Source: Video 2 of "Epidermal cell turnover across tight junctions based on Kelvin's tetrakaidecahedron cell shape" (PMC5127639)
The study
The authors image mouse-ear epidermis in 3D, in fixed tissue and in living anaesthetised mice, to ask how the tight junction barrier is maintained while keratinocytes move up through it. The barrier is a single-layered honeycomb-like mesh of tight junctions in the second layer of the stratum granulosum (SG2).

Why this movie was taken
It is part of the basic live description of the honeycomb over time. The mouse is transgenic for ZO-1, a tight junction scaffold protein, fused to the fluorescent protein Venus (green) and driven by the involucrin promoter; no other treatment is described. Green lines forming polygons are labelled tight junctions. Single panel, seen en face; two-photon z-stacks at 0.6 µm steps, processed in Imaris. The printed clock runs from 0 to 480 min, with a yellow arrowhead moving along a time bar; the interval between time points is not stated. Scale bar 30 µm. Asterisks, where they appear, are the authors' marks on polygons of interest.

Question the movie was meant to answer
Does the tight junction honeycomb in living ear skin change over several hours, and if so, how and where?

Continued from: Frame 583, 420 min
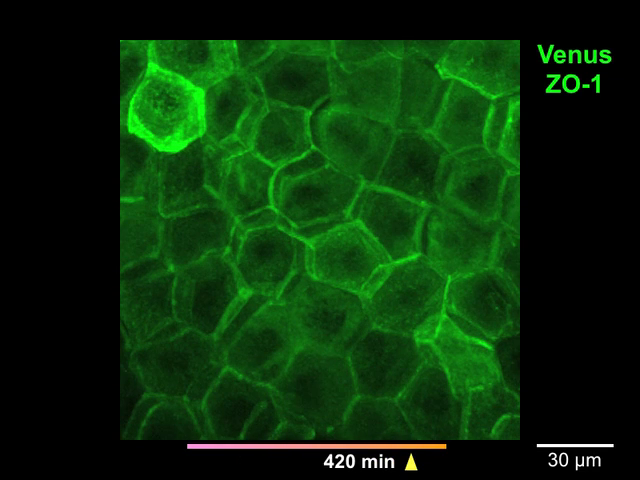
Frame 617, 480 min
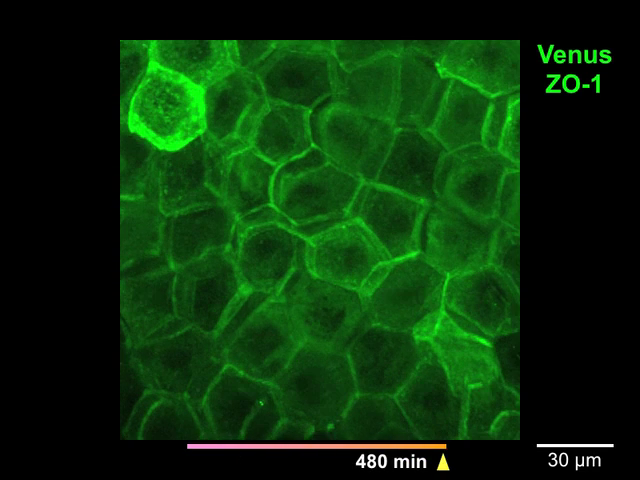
By 480 min the granular layer still keeps most of its junctional ZO-1 mesh, and the places vacated by the two marked cells are bounded by thin lines that have strengthened. In the first cell's position the right-hand line is about a quarter brighter than an hour ago and the upper-left keeps its arc and haze, as expected if a cell beneath is building its own junction. In the lower cell's position the lower edge has brightened and the right-hand line holds, both inside the old outline. Its upper-left side stays faint and the first cell's upper-left is diffuse, so complete closure is not shown.

The third cell has lost its speckles and is now smooth with weak lower-left and inner upper lines. It has therefore gone from sharpened border to speckled interior to fading, much as the first cell did, and has not recovered.

Over eight hours, then, most junctions keep their partners while a few cells lose ZO-1 at different times. No obvious break opens in the mesh, which fits cell-by-cell handover, although the barrier's permeability was not measured here.

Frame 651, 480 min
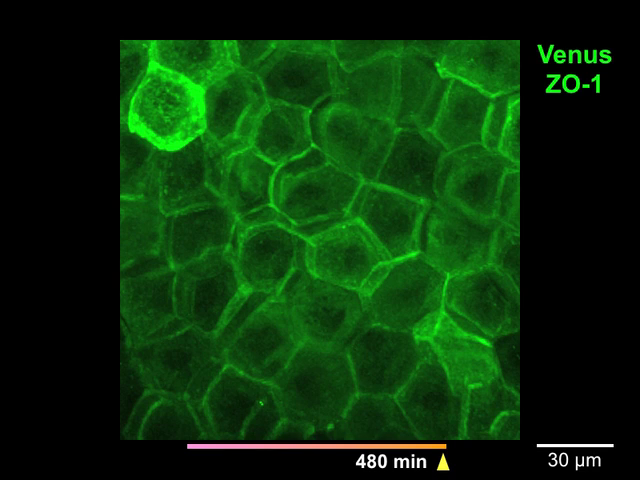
The barrier does not change here, because the clock still reads 480 min and this is the last time point held on screen. Every granular-layer cell keeps its neighbours, junctional ZO-1 and nested outlines, so nothing is added about how stable the junctions are.

In the first cell's position, the candidate successor has a rounded upper-left arc, a diffuse Venus-ZO-1 haze and thin but distinct right and lower-left lines. The lower cell's position ends as a dark-centred haze with a bright lower edge and a clear right-hand line. Both outlines can be followed most of the way round, but each is diffuse or faint at the upper left, so a fully closed replacement polygon is not shown. Staggered ZO-1 loss in single cells is visible; that a successor sealed beneath each of them before its junction faded is inferred, most strongly for the lower cell's right side, where the inner line was there all along.

A side view through depth would be needed to show whether the nested outlines belong to stacked cells, and a tracer to show whether the seal held.

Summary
Granular-layer keratinocytes keep the skin sealed by joining tight junctions into a continuous honeycomb, in which ZO-1 links the sealing claudins to actin. Because each cell eventually leaves this layer, its successor must take over the seal. Over eight hours most cells kept their neighbours, while a few lost ZO-1 one at a time. A cell at the field edge lost its beaded border within the first hour, leaving a parallel line. The upper marked cell's border began to weaken at 150 min, its interior became speckled at 180 min, and both pools had largely faded by 240 min, with upper and right borders down about 70%. The lower marked cell was crisp at 240 min, softened from 270 min and was a faint haze by 330–360 min. A third cell, beside the second brightly filled cell, built up its border until 300–330 min, lost much of it by 360 min and had not recovered at 480 min. Typical junctions elsewhere dimmed by only about 15–18% over the whole movie, so bleaching or a general focus shift is unlikely. Thinner lines remained around the marked cells, probably junctions of cells beneath, and no obvious gap opened.

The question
The movie answers this partly. The honeycomb does change over several hours, in single cells at different times rather than across the whole sheet. The upper cell shows it between 120 and 240 min, the lower cell between 240 and 360 min. The lower cell gives the best evidence for handover: along its right side an inner line was paired with the outer one from the start, and after the outer faded at 300–360 min the inner remained, 2–3 µm inside, and strengthened. In the upper cell the remaining right and upper lines lie within about half a micrometre of the lost ones, so position alone does not separate them from remnants, but the right line strengthened between 270 and 480 min. In the same kind of mouse, new junctions form beside old ones at slightly lower depth (PMC6565750). I could not trace a complete replacement polygon before either loss. Local depth shifts remain possible, and without a tracer the movie cannot show that the barrier stayed tight.

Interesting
1. Many nested outlines last for hours, whereas a cell loses its border in about one to two. In a few cells an inner outline brightens gradually, as in the nested cell near the field edge. Handover may involve a long paired stage and then a quick release. Confidence is moderate that the pairs persist and that inner lines can outlast outer ones, low that every pair is two stacked cells. Side views through depth and claudin staining would test this.

2. Borders brightened before they were lost: the upper cell's upper border by about a quarter up to 120 min, the lower cell's upper-left border by about half up to 240 min, and the third cell's lower-left border more than twofold up to 300 min, while other junctions did not. The edge, upper and third cells were also speckled inside around the time of loss. Contraction or ZO-1 internalisation might precede junction loss. Confidence is moderate in the pattern, low in the cause, since a local depth change could contribute. Frequent full-depth imaging with myosin and endosome reporters, then blocking contraction or uptake, would help.

3. The four losing cells do not touch and change at different times. Neighbours might delay each other's departure, protecting the seal. Confidence is low with four events. Mapping many losses against random timing, then ablating one cell and watching its neighbours, would test it.

